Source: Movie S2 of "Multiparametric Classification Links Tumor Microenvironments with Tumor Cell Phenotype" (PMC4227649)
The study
The authors use multiphoton microscopy in living, anaesthetised SCID mice to film human breast cancer cells (MDA-MB-231) in tumours grown in the mammary fat pad, and ask how the tissue around the cells relates to how they move.

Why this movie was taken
It is part of the basic description of tumour cell behaviour in untreated tumours, giving high-magnification views of individual cells. Green: tumour cells, expressing the fluorescent protein Dendra2. Purple: collagen fibres (second harmonic generation). Red: blood vessels, labelled with injected Texas Red dextran. White: macrophages, which take up the dextran. Four panels show separate examples: a and b, cells near collagen fibres; c and d, cells near blood vessels. Each is a time lapse of 30 min; the methods give 3 min between time points and 5 µm optical sections, but the movie has about 20 distinct frames, so the frame interval is uncertain. No clock or scale bar is printed.

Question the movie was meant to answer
What do the outline and body of individual tumour cells do over half an hour, and how does this relate in space to nearby collagen fibres and blood vessels?

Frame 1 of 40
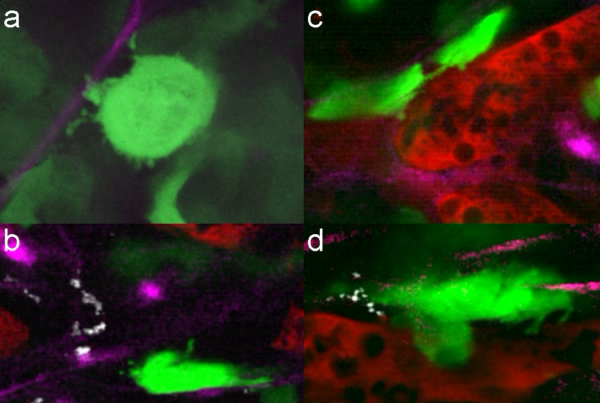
Human breast cancer cells are growing here in a mouse mammary fat pad, within a stroma of collagen fibres, perfused vessels and macrophages. Dendra2 fills the tumour cells and so traces even their thin extensions. In other work, such cells push out actin-driven protrusions, adhere to matrix through integrins and pull themselves along by actomyosin contraction; short protrusions called invadopodia can instead deliver proteases that degrade matrix. The movie asks whether these cells travel or mainly remodel their edges in place, and whether that activity is directed at collagen or vessels.

In a, a rounded cell bears short projections around its edge, but its longest, most irregular ones extend toward the neighbouring collagen fibre and appear to touch it, suggesting local adhesion or probing. In b, an elongated cell tapers at one end and extends a slender process from its flank, near dextran-laden macrophages. In c, two elongated cells lie along a vessel wall, joined by a thin strand; the dark spots in the dextran are probably blood cells excluding it. In d, a rounded lobe of a vessel-side cell overlaps the lumen signal, which could mean entry into the vessel or simply overlap within the 5 µm section. Direction of movement cannot be judged yet.

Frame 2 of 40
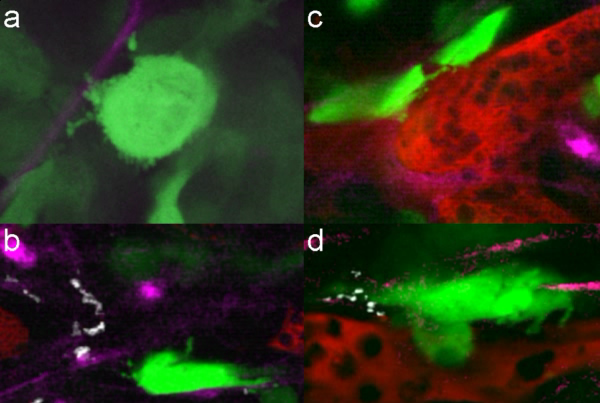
The tumour cells keep their bodies in place over this first interval while their thin edges begin to rework, so protrusion is running faster than any locomotion. In a, the projection nearest the upper part of the collagen fibre swells from a thin, irregular strand into a drop with a short tail, without getting shorter, and the lower collagen-side extensions are slightly rearranged. Local actin turnover or cytoplasm moving into the process probably explains this, though more of a thin process could also have entered the optical section. In c, the strand between the two cells persists, and fine projections show along the vessel-facing edge of the lower one.

The clearest change is inside the vessels: most dextran-excluding spots in c and d occupy new positions while the walls stay put, supporting their reading as blood cells. Their discrete outlines suggest sluggish flow, since fast cells would smear during scanning. In d, the large round one beside the lobe does not move, so it is probably held at the wall, while an irregular dark clump beyond the lobe has come closer to it. The lobe keeps its position, as does a dextran-poor patch near its tip; whether it lies inside the lumen remains unresolved.

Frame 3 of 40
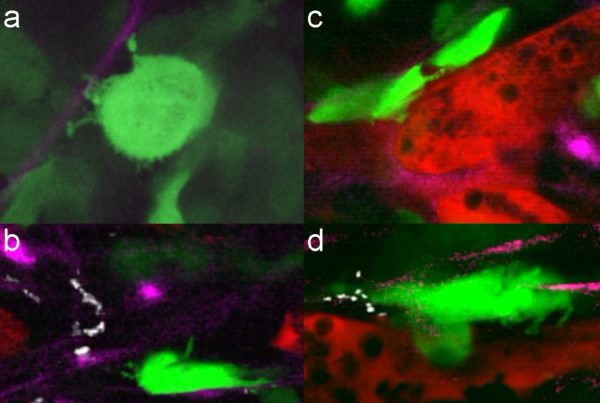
The tumour cells keep remodelling their edges while their bodies stay anchored. In a, the drop-shaped tip by the upper collagen fibre is now joined to the cell by a thin stalk, the middle tuft puts a short tip across the fibre, and the lower process is more continuous with its bulbous end. The stalk may simply have entered the optical section. Either way, the most elaborate extensions remain on the collagen-facing side, consistent with local probing or adhesion.

In b, the flank process straightens without a clear gain in length, and the blunt end rounds off as its pointed tip draws in slightly. The strand in c persists, so the two cells keep their contact along the vessel.

Most blood cells have again changed places in c and d, and the irregular clump in d now lies against the opposite wall. The large round cell beside the lobe and the dark patch near the lobe's tip both stay where they were. The patch lacks dextran but still carries Dendra2, so it could be the lobe itself displacing plasma or a stationary blood cell that the lobe overlaps. Dextran-filled spots beside that cell rearrange slightly, suggesting macrophage or vesicle movement.

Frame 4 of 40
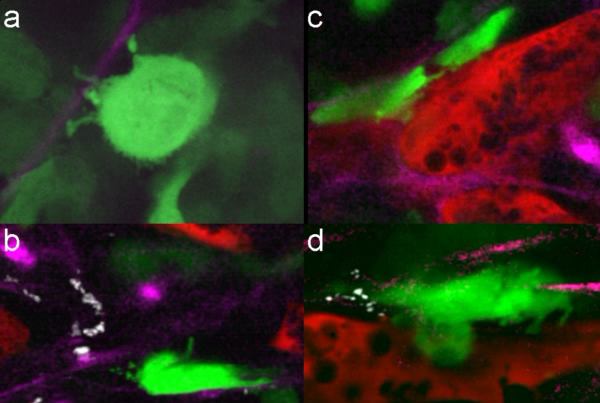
The cell in a extends its middle collagen-side cluster into a longer thin process. It now reaches across the fibre and ends in a small curved tip beyond it, where one interval earlier only a short fleck crossed. The lower bulbous process and the upper drop-tipped one barely change, so extension is local to single protrusions rather than a general spreading of that side. Actin polymerisation probably drives it, and the fibre may offer adhesion, but the cell body does not follow.

In b, the flank process keeps its length, while the strand at the blunt end reaches farther from the cell than before and ends in separate dots. A thin extending process that is only partly in the section would look like this; shed fragments are the alternative. A vessel newly prominent above favours some shift in depth.

A similar shift may explain the dimmer cells and clearer collagen in c, where the connecting strand survives. Blood cells there now form irregular clumps, perhaps red cells aggregating in slow flow, with a large round one near the vessel's rounded end. The lobe in d stays fixed, with its dark patch and the large round blood cell beside it unchanged, while smaller cells exchange and the dextran-loaded spots rearrange.

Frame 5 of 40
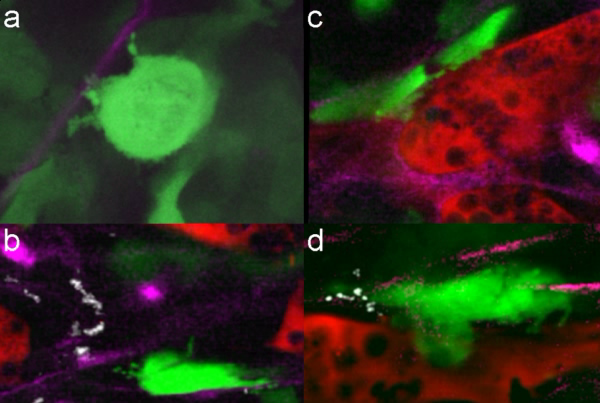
The cell in a appears to take back the thin process it had just sent across the collagen fibre. Its crossing stalk and small tip are no longer distinct, leaving a shorter, fainter tuft at the fibre, while the lower process turns from a bulb into a ragged branch and the upper process divides into a drop joined to the body and a small bead beyond it. Protrusions that come and go within one or two frames fit rapid actin assembly and disassembly, with contacts too weak or brief to pull the body forward. A small focal shift could contribute, since the fibre now looks slightly sharper.

In b the flank process persists, and fine strands at the blunt end again look partly linked, which argues against those dots being shed fragments.

The strand in c survives while the blood cells beside it redistribute and more fill the neighbouring vessel, so the vessels remain perfused. In d the lobe stays anchored, with the dark patch near its tip and the large round blood cell beside it still in place, and dextran-loaded spots nearby rearrange slightly.

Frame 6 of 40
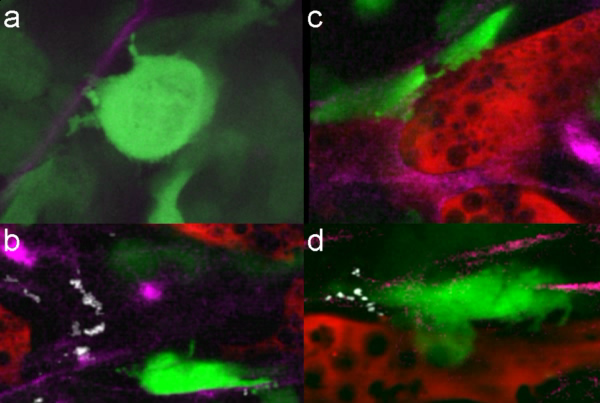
The tumour cells mostly hold the shape and contacts they had, so this is a quiet interval for the bodies and a modest one for the edges. In a, the upper process remains a drop at the body with a bead beyond it, and the middle tuft and lower branch still meet the collagen fibre. Individual tips come and go, but these three protrusion sites have lasted through every frame, which suggests stable adhesion or actin-organising sites at the fibre. In b, the strands at the blunt end rejoin into one thin process with a small terminal swelling, so the earlier dots were probably parts of it leaving the section; the vessel beside it dims, which also fits a focal shift.

In d, the lobe keeps its place and its dextran-poor patch. So does the large round blood cell beside it, which shows that blood cells can sit still at this wall for many minutes. The patch could therefore be another such cell under the lobe, or the lobe itself pressing into the vessel.

In c, small blood cells reshuffle, yet a large one near the vessel's rounded end has not moved since the last frame, perhaps an adherent leukocyte. The intercellular strand persists.

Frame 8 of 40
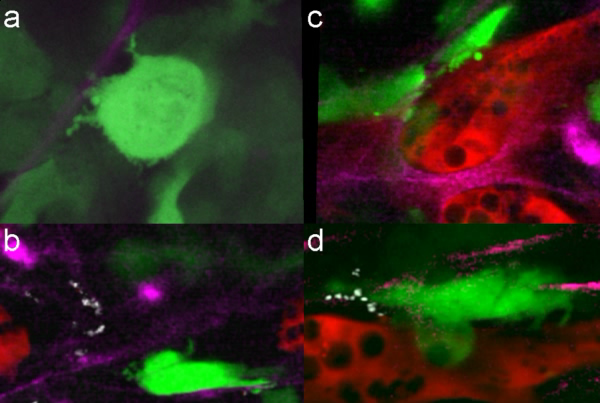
The tumour cells are still reworking their edges while their bodies stay in place, and the upper cell in c now carries a bright, round Dendra2-filled bulb on its vessel-facing edge. A small knob already stood at this spot and became a little more distinct before the bulb appeared, so the bulb is probably that knob swelling or coming into focus rather than a wholly new protrusion. Depth clearly shifts here: the edge beside it resolves into a row of fine protrusions, another Dendra2-filled body now overlaps the vessel's rounded end, the upper vessel dims and the collagen sharpens. The strand to the neighbour is much fainter, probably for the same reason. One large blood cell has not moved from the rounded end while the smaller ones turn over, strengthening the case for an adherent cell.

In a, the lower branch becomes a beaded string with a terminal bulb and the middle tuft shortens, yet all three collagen-side sites persist. In b, the flank process bends into a hook; the vessel above leaves the section.

In d, the dark patch in the lobe is rounder and crisper but has not moved, as more dextran signal appears around it.

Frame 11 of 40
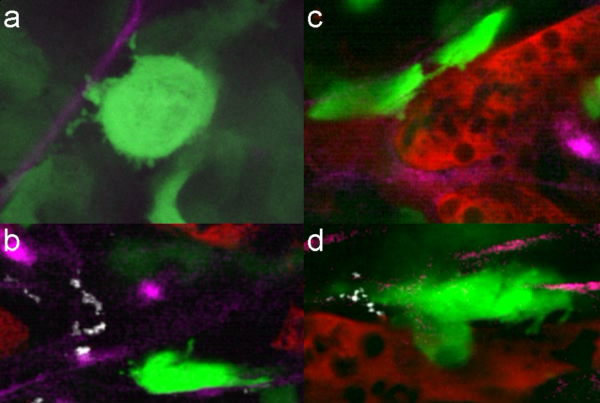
The system has not moved on at this point: the image is identical to the opening one, blood cells included. The recording therefore holds ten time points, about 27 min if they are 3 min apart, and has started over. The missing bulb and the clear strand in c are this reset, not retraction or renewed contact. In the last new time points before it, the bulb stayed in place and the blood in c almost stopped rearranging.

Setting the end beside the start gives the net result: the cells remodel their edges but hardly travel. In a, the body's centre shifts by less than 2% of its diameter relative to a fibre that does not move, with its far side drawing in by about 3%. In b, the blunt end draws in by about 7% of the cell's length and the flank process loses a little of its own. In other MDA-MB-231 tumours, slow cells average about 0.2 µm/min and fast ones about 1 µm/min (PMC8674234). If the cell in a is about 20 µm across, its net speed is below 0.02 µm/min, well under both.

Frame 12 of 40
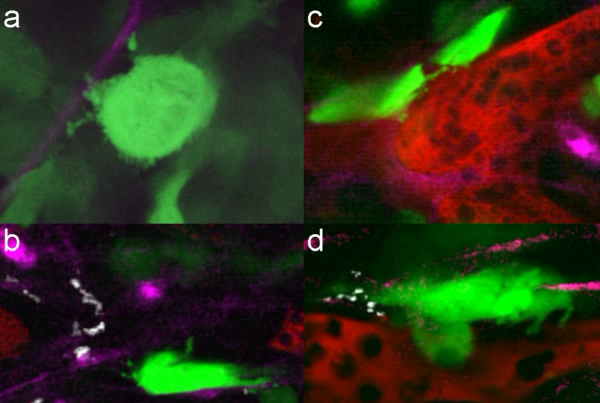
Nothing new happens here, because this is the first interval shown again, but a second look separates the cells that stay from those that pass. The blood is the most dynamic part, while the tumour cells stay anchored beside it. In c, the large dextran-excluding cell near the vessel's rounded end disappears and irregular clumps of smaller ones take its place, so at this stage blood is still moving through the pocket. The strand between the tumour cells survives, and fine projections dot the vessel-facing edge of the lower cell.

In d, an irregular dark clump comes nearer to the lobe from beyond it, while the large round blood cell on the lobe's other side stays fixed, probably adherent. The dark patch near the lobe's tip also keeps its place and its Dendra2 signal, as either a lobe displacing dextran or a stationary cell beneath it would.

In a, the upper process swells into a drop whose stalk is barely visible, and the lower branch shows a forked end near the collagen fibre. The cell in b barely changes.

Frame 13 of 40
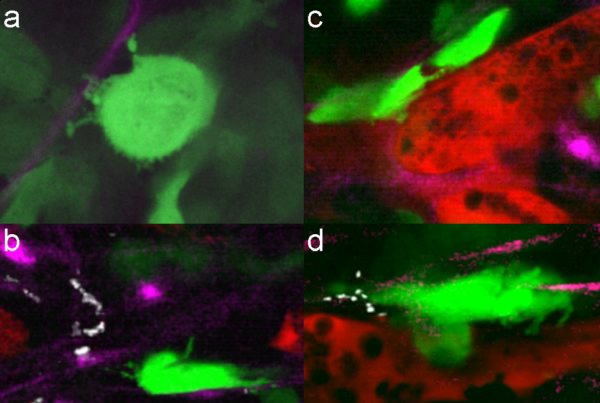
The replay continues with the second interval, in which the tumour cells stay anchored while the blood beside them turns over. In a, the upper drop-shaped tip gains a stalk running to the body, the lower branch is one continuous process with a bulbous end, and the middle tuft forms small loops at the collagen fibre with one short tip across it. That tip is the start of the longer crossing process already described. In b, the flank process straightens but does not lengthen clearly, and the blunt end rounds off, so this cell's main change is a slight drawing-in rather than an advance.

In d, the dark patch in the lobe is as free of dextran as before and has not faded. It still carries Dendra2, so lobe entry, indentation of the wall and overlap with a lingering blood cell all remain possible.

In c, the clumps give way to scattered cells and brighter plasma, and the neighbouring vessel sharpens, consistent with continued perfusion plus a slight depth shift. The intercellular strand survives.

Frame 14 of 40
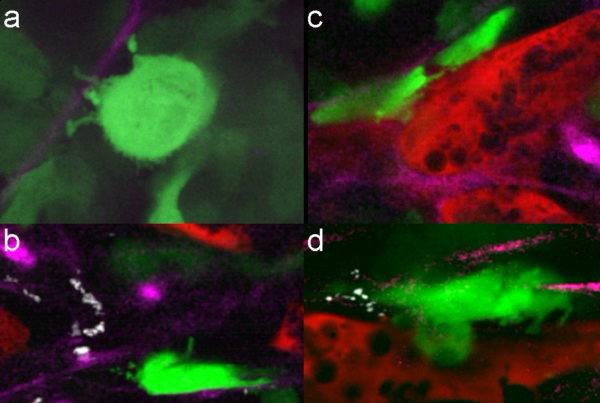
The cell in a is shown again sending its process across the collagen fibre. This is the same event as before, not a second probe, so the movie documents one crossing only. The process lengthens from the short tip on the fibre to a curved end beyond it within one interval, while the upper and lower processes barely change. That favours local actin assembly at a lasting protrusive site, without pulling the body along.

In c, large round dextran-excluding cells are near the vessel's rounded end, and irregular clumps line the lumen. Blood still exchanges freely at this stage, since the arrangement is almost unrelated to the previous one. The intercellular strand persists, though both tumour cells dim as nearby collagen sharpens, which suggests a small depth shift.

In b, the blunt-end strand reaches farther and breaks into dots just as the upper vessel reappears, so parts of it are probably leaving the section rather than shedding. In d, the lobe, its dark patch and the large round blood cell beside it stay fixed as smaller cells and dextran-loaded spots rearrange.

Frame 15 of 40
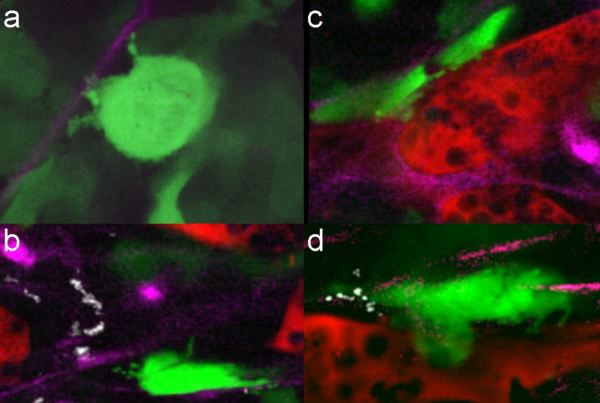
The replay again shows the cell in a losing its thin process across the collagen fibre within one interval, with a faint tuft left at the fibre, a ragged lower process, and the upper process split into a drop and a bead. The body stays put, consistent with rapid local actin turnover, though a small focal shift may contribute. In other MDA-MB-231 xenografts, slow, stem-like tumour cells extend oscillating invadopodial protrusions toward matrix fibres and vessels (PMC8674234). One extension and loss, with no invadopodial marker, is compatible with that but cannot show that these processes are invadopodia or that they oscillate.

The blunt-end strands in b partly relink, so they were probably never shed.

In c, blood cells redistribute beneath the surviving strand and fill the neighbouring vessel. A large round one now sits a little farther from the rounded end than the large one in the previous frame, either a moved cell or a different one. In d, the lobe and its dark patch stay anchored.

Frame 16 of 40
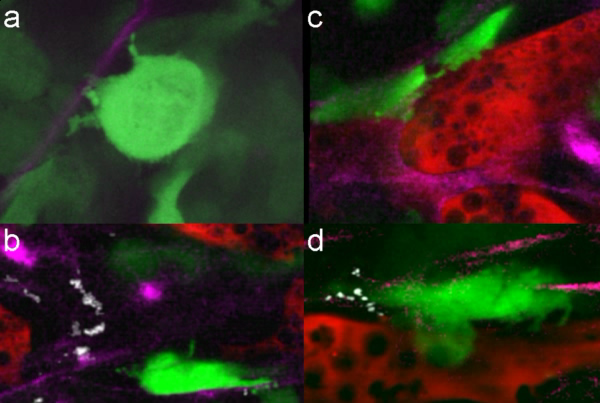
The tumour cells' bodies and main contacts hold while their fine edges change little; this is the quiet interval seen before, so it adds no independent event. In a, the upper process stays divided into a drop and a bead, and in b the blunt-end strands rejoin as the vessel beside them dims.

In c, many small dextran-excluding cells crowd the lumen and change places, while one much larger cell near the rounded end does not move at all. The smaller ones are probably red cells turning over in plasma, and the larger one may be a leukocyte or a small cluster held at the wall. The contrast matters: it shows that the large cell is retained while blood around it is still moving. The intercellular strand persists beside this flow, so the tumour cells keep their contact without visibly advancing along the vessel.

In d, the dark patch keeps its place within the lobe, as does the equally large round blood cell beside it. Lumen entry and overlap in depth remain equally possible.

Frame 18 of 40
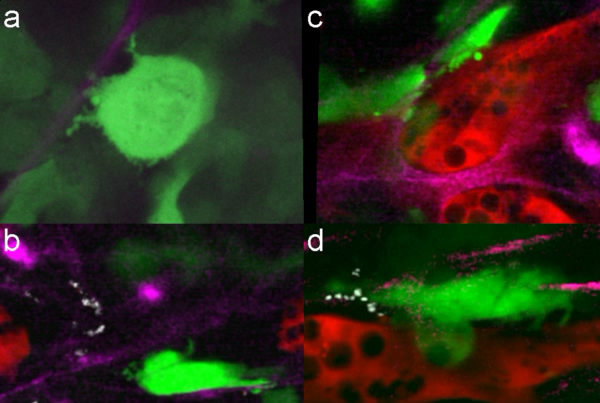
The upper cell in c again shows its round, Dendra2-filled bulb on the vessel-facing edge, the same bulb as before rather than a second one. A fainter knob stands at exactly this spot in the preceding frame, so the bulb either swells from that knob or comes into focus; the upper vessel dims, collagen sharpens and another tumour cell appears over the vessel's rounded end at the same moment, which favours focus for much of the change. It stays for the remaining time points, at least 6 min at 3 min each, whereas blebs in other cells usually retract over 1-2 min (PMC4632591). A swollen protrusion tip or attached vesicle therefore fits better than a bleb.

The large dextran-excluding cell keeps its position near the rounded end as smaller ones thin out, so it is held there.

In a, the lower branch becomes beaded with a terminal bulb while the body stays put; in b, the flank process curls into a hook. In d, the dark patch in the lobe is unchanged in place but more sharply outlined as dextran signal rises around it, which leaves lumen entry unproven.

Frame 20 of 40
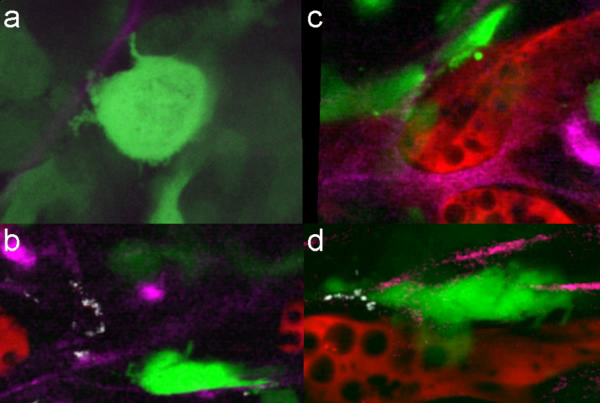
The cell in a redistributes its protrusions without moving its body: the upper process becomes a straighter, continuous strand along the collagen fibre, while the lower branch draws in from a beaded string to a short, ragged tuft. Opposite changes on one side of a cell suggest local actin assembly and disassembly, though tilt in depth could contribute. In b, the flank process uncurls from its hook, remaining slightly shorter than at the start, but the body does not follow.

In c, the round bulb stays exactly in place on the vessel-facing edge, longer than a typical bleb. The blood beside it has nearly stopped: the same cells keep almost the same arrangement over these last time points, in both the main and the neighbouring vessel, where earlier the pattern changed at every interval. Local stasis is the likely reading, since moving blood would not keep its pattern for minutes. The bulb's later fate was not recorded.

In d, the dark patch stays within the lobe, and the large round blood cell beside it also stays while some others shift. The lobe's Dendra2 has faded by about a third since the start, so a thinner part of it is in the section, or bleaching contributes. A lingering blood cell overlapped by the lobe fits as well as lumen entry.

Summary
Dendra2-expressing tumour cells beside collagen or perfused vessels keep remodelling their thin edges while their bodies stay put. The file plays the same ten time points four times, so only frames 1-10 are independent; at 3 min each they span about 27 min, and times below assume this.

In a, three protrusion sites facing the collagen fibre persist while their tips change. A process crosses the fibre at about 9 min and is gone by 12 min; near 27 min the upper process is a straighter strand and the lower one a ragged tuft. Local actin turnover probably drives this, though focal drift contributes. In b, the flank process keeps its length at first, hooks at 21 min and ends slightly shorter, while the blunt end draws in by about 7% of the cell's length. In c, two cells lie along a vessel, joined by a strand that fades as depth shifts, and a knob on the vessel-facing edge becomes a bright bulb at about 21 min. In d, a lobe with a dextran-poor patch stays over the vessel while some blood cells pass and others stay fixed.

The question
The movie answers this partly. Bodies show almost no net displacement: in a, the centre moves less than 2% of its diameter (frames 1 and 10), while outlines change within single intervals (a, frames 4 and 5; b, frame 8). In a, the longest and most persistent protrusions face and touch the collagen fibre. In c and d, cells lie against vessels, and one lobe overlaps the lumen signal. This fits the slow, protrusive phenotype described near vessels in other MDA-MB-231 tumours (PMC8674234). It does not show that collagen or vessels cause the behaviour, that matrix is degraded, or that a cell enters a vessel. There are only four selected examples, no invadopodial markers or scale bar, and depth drifts.

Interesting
First, the bulb in c holds its place from about 21 to 27 min, longer than the 1-2 min in which blebs usually retract (PMC4632591), and a fainter knob precedes it. It could be a swollen protrusion tip or an attached vesicle, and a focal shift explains part of its sudden brightness; confidence is low to moderate. Imaging thin z-stacks every few seconds, with membrane and F-actin reporters, would show attachment, retraction or release.

Second, the dark patch in the lobe in d lacks dextran in every time point but carries Dendra2, and a round blood cell of similar size beside it is equally immobile (frames 1-10). The lobe could be pressing into or entering the lumen, or overlapping a second stationary blood cell. Anchoring is fairly sure, entry is not. Sub-micrometre z-stacks with labelled endothelium and leukocytes would separate these.

Third, blood in c changes its arrangement at nearly every interval early on, but is almost unchanged from 21 to 27 min, and one large cell sits at the same spot from about 12 min. This suggests flow that slows to near stasis, with cells held at the wall; time points taken closer together than stated would look similar. Stasis might lengthen wall contact or reduce washout of secreted signals, but its effect on tumour cells is speculation. Line scans of labelled red cells and leukocytes, compared with protrusion rates, would test it.

